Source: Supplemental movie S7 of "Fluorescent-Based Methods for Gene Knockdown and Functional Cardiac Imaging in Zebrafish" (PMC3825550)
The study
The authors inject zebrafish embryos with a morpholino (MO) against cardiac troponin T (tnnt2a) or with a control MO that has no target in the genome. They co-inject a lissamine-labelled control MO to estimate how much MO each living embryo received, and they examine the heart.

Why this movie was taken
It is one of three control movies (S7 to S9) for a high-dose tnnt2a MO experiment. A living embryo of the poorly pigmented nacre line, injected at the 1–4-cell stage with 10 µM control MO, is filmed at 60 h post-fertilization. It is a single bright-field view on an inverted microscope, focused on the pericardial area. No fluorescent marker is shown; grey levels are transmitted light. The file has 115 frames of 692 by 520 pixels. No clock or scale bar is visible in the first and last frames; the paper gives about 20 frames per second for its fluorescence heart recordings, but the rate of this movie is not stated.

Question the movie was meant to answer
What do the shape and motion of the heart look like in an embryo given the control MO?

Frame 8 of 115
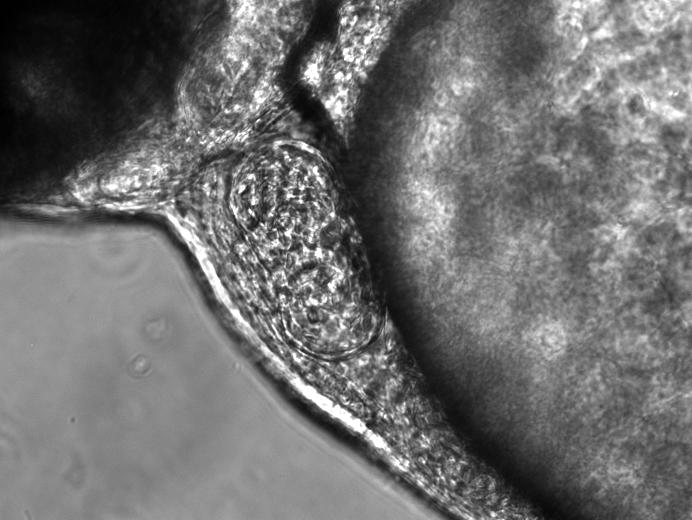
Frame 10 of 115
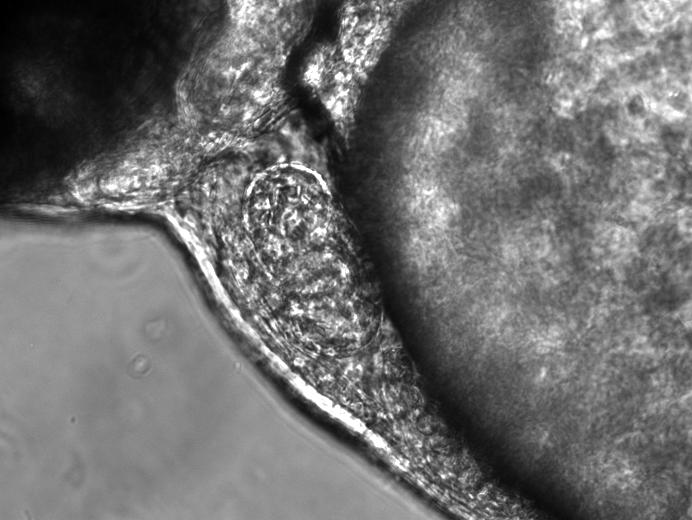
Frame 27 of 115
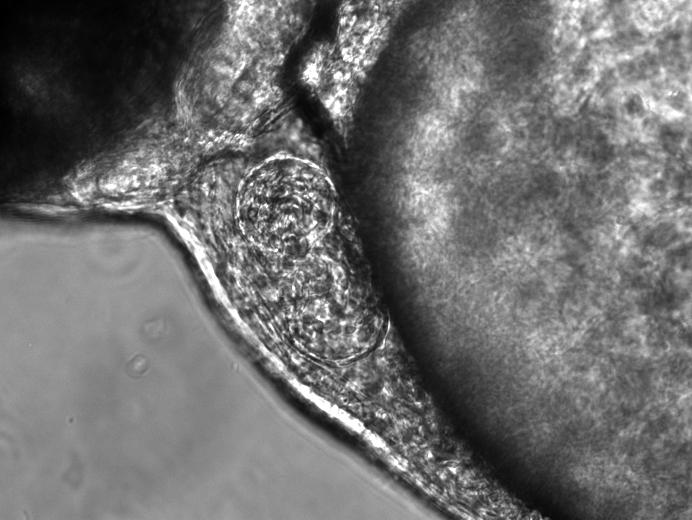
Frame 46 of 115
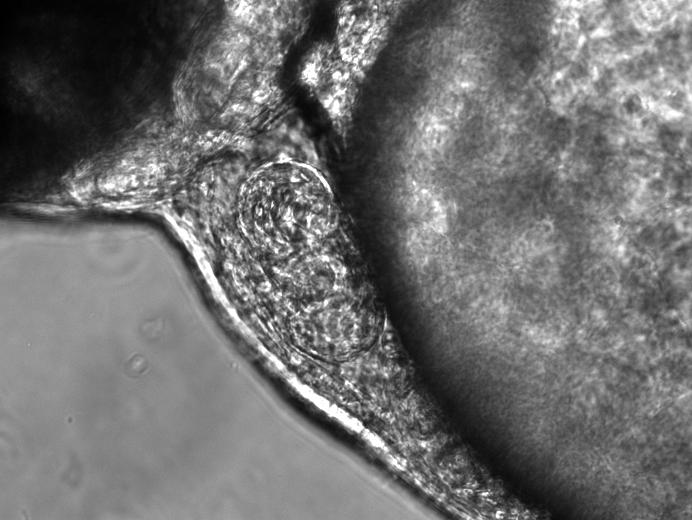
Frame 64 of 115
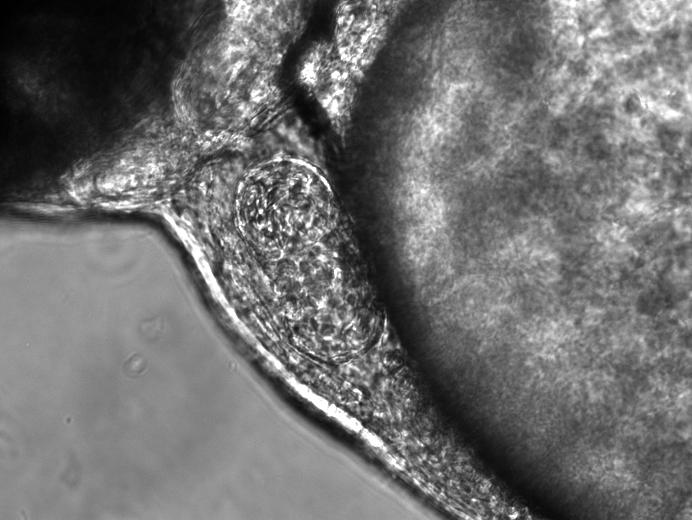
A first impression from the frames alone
Blurred bright bodies appear beyond the dome early in each contraction: a possible outflow tract filling. Seen: when the dome has just begun to narrow (frames 10, 20, 46, 56, 66, 85, 101, 111), the gap between it and the head tissue holds soft bright bodies. They are hardly visible when the dome is full (7, 17, 43, 53, 72, 108) and weaker at the tight cap (5, 14, 23, 69). Inference: blood ejected into an outflow tract or bulbus just out of focus would swell there early in systole and then drain, which would make the dome ventricular. Nothing in the notes explains this pulsing region. The alternative is static tissue uncovered as the dome pulls back and covered again later.

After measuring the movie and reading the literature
Blurred spots beside heart are mostly uncovered tissue
Each time the head-end chamber of this one control zebrafish heart shrinks, it uncovers soft spots that are mostly the same fixed tissue on every beat, and a brief irregular flicker early in the contraction may be blood leaving the heart, though no blood cell could be followed.

The first reader saw soft bright bodies between the head-side dome of the heart and the head, clearest as the dome starts to narrow, and suggested an outflow tract filling with blood. The direct test, following blood cells or an outflow marker, cannot be made on this file. What can be tested is whether the bodies repeat.

I removed drift and folded the movie, one embryo and about 12.5 beats, at 9.20 frames per beat. The rhythm is real: beside the full dome the gap is dark and smooth (grey 84, texture 20-25), and as the dome pulls back it becomes brighter and more textured (about 103, about 31). But this follows how far the dome has retreated (r about 0.7), and at equal dome height early frames are no richer than later ones. The bodies return to the same places: frames five beats apart match and correlate at 0.80-0.87. Six of the reader's eight named frames lie outside the window in which the pattern is irregular. By the reader's own refutation test, most of the bodies are tissue uncovered by the beat.

Something else happens in two of twelve phase bins, as the dome starts to empty. About a third of the patch's texture then fails to repeat, even after elastic registration, against 0.02-0.14 in the other ten. Refilling is as fast and gives 0.07, though then the tissue is squeezed and not stretched, so the control is imperfect. Only 11 frame pairs fall in the window, they overlap, and I chose it after seeing the data. Blood in the dome, the positive control, reaches 0.8. Ejected blood is the likeliest cause, but head tissue also varies through the beat, so irregularity is not proof of blood. No chamber was seen to swell and drain.

The lower chamber carries moving blood while the dome is empty, and the dome then fills. This order fits atrium then ventricle, so the dome is probably the ventricle, as labelled at the head side in Fig 1b.

Other movies do not settle it. S9 and S1 are suggestive, but in S9 the signal rises with the chamber's own; S8 is uninterpretable; S12 hardly beats.

Main Figs 1-4 and the text show no outflow tract; Fig S2 was unavailable. Ejection into the bulbus is textbook physiology; the nearest opened papers (source; PMC13125888) do not report this flicker. Low interest.

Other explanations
A. Uncovering of static tissue alone: explains position, brightness and texture; does not easily explain the irregular window; 0.25 as the whole story. B. Timing jitter plus fast motion giving false irregularity: refilling moves as fast and gives 0.067, and elastic registration keeps the peak, but the gap tissue is compressed, not stretched, in refilling, so this control is imperfect; 0.25. C. Haze or halo from the dome wall: the patch ends only ~3 px above the highest dome edge, so its darkness at full dome (84) may be a halo; the irregularity is low (0.02-0.08) when the blood-filled dome is closest, so haze is a poor explanation of that part; 0.1. D. Bulbus distending: gap edge at rows 128-136 stays at 302-307 px and rows 136-144 are widest (315-318, SD 4-5) at 8/12 and 0, with no clear pattern; no hysteresis against dome height; 0.1. E. Splice or repeated frames: frame differences smooth, none repeated; under 0.05.

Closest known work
Nearest opened: PMC3825550 (source): same embryos and bright-field view, ventricle only. PMC13125888 (opened in passages): zebrafish bulbus size in larvae and adults of fibrillin mutants; same structure, but older fish and measured size, not flicker. Abstract only: PMC8596013 (compliant, non-contractile bulbus as part of the fish outflow tract, trout, ex vivo); PMC2291041 (light-microscopy ventricular wall motion at 2-5 days). That the ventricle ejects into the bulbus in systole is textbook knowledge, recalled and not tested against an opened paper. Left as new: nothing biological; only that the bright-field texture may be irregular at ejection in one embryo.

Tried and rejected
Whole-gap brightness: almost flat. Gap-edge swelling: rows 112-128 picked the wrong edge; rows 128-144 no clear swelling. Equal-height comparison: no early excess. Head 'stripe' and 'head' as fixed-tissue nulls: both vary between beats, so only the left pericardium (0.01 throughout) served as null, and it barely moves. S8 pole patches: no separation. Cell tracking: not attempted, 50 ms steps are too long.

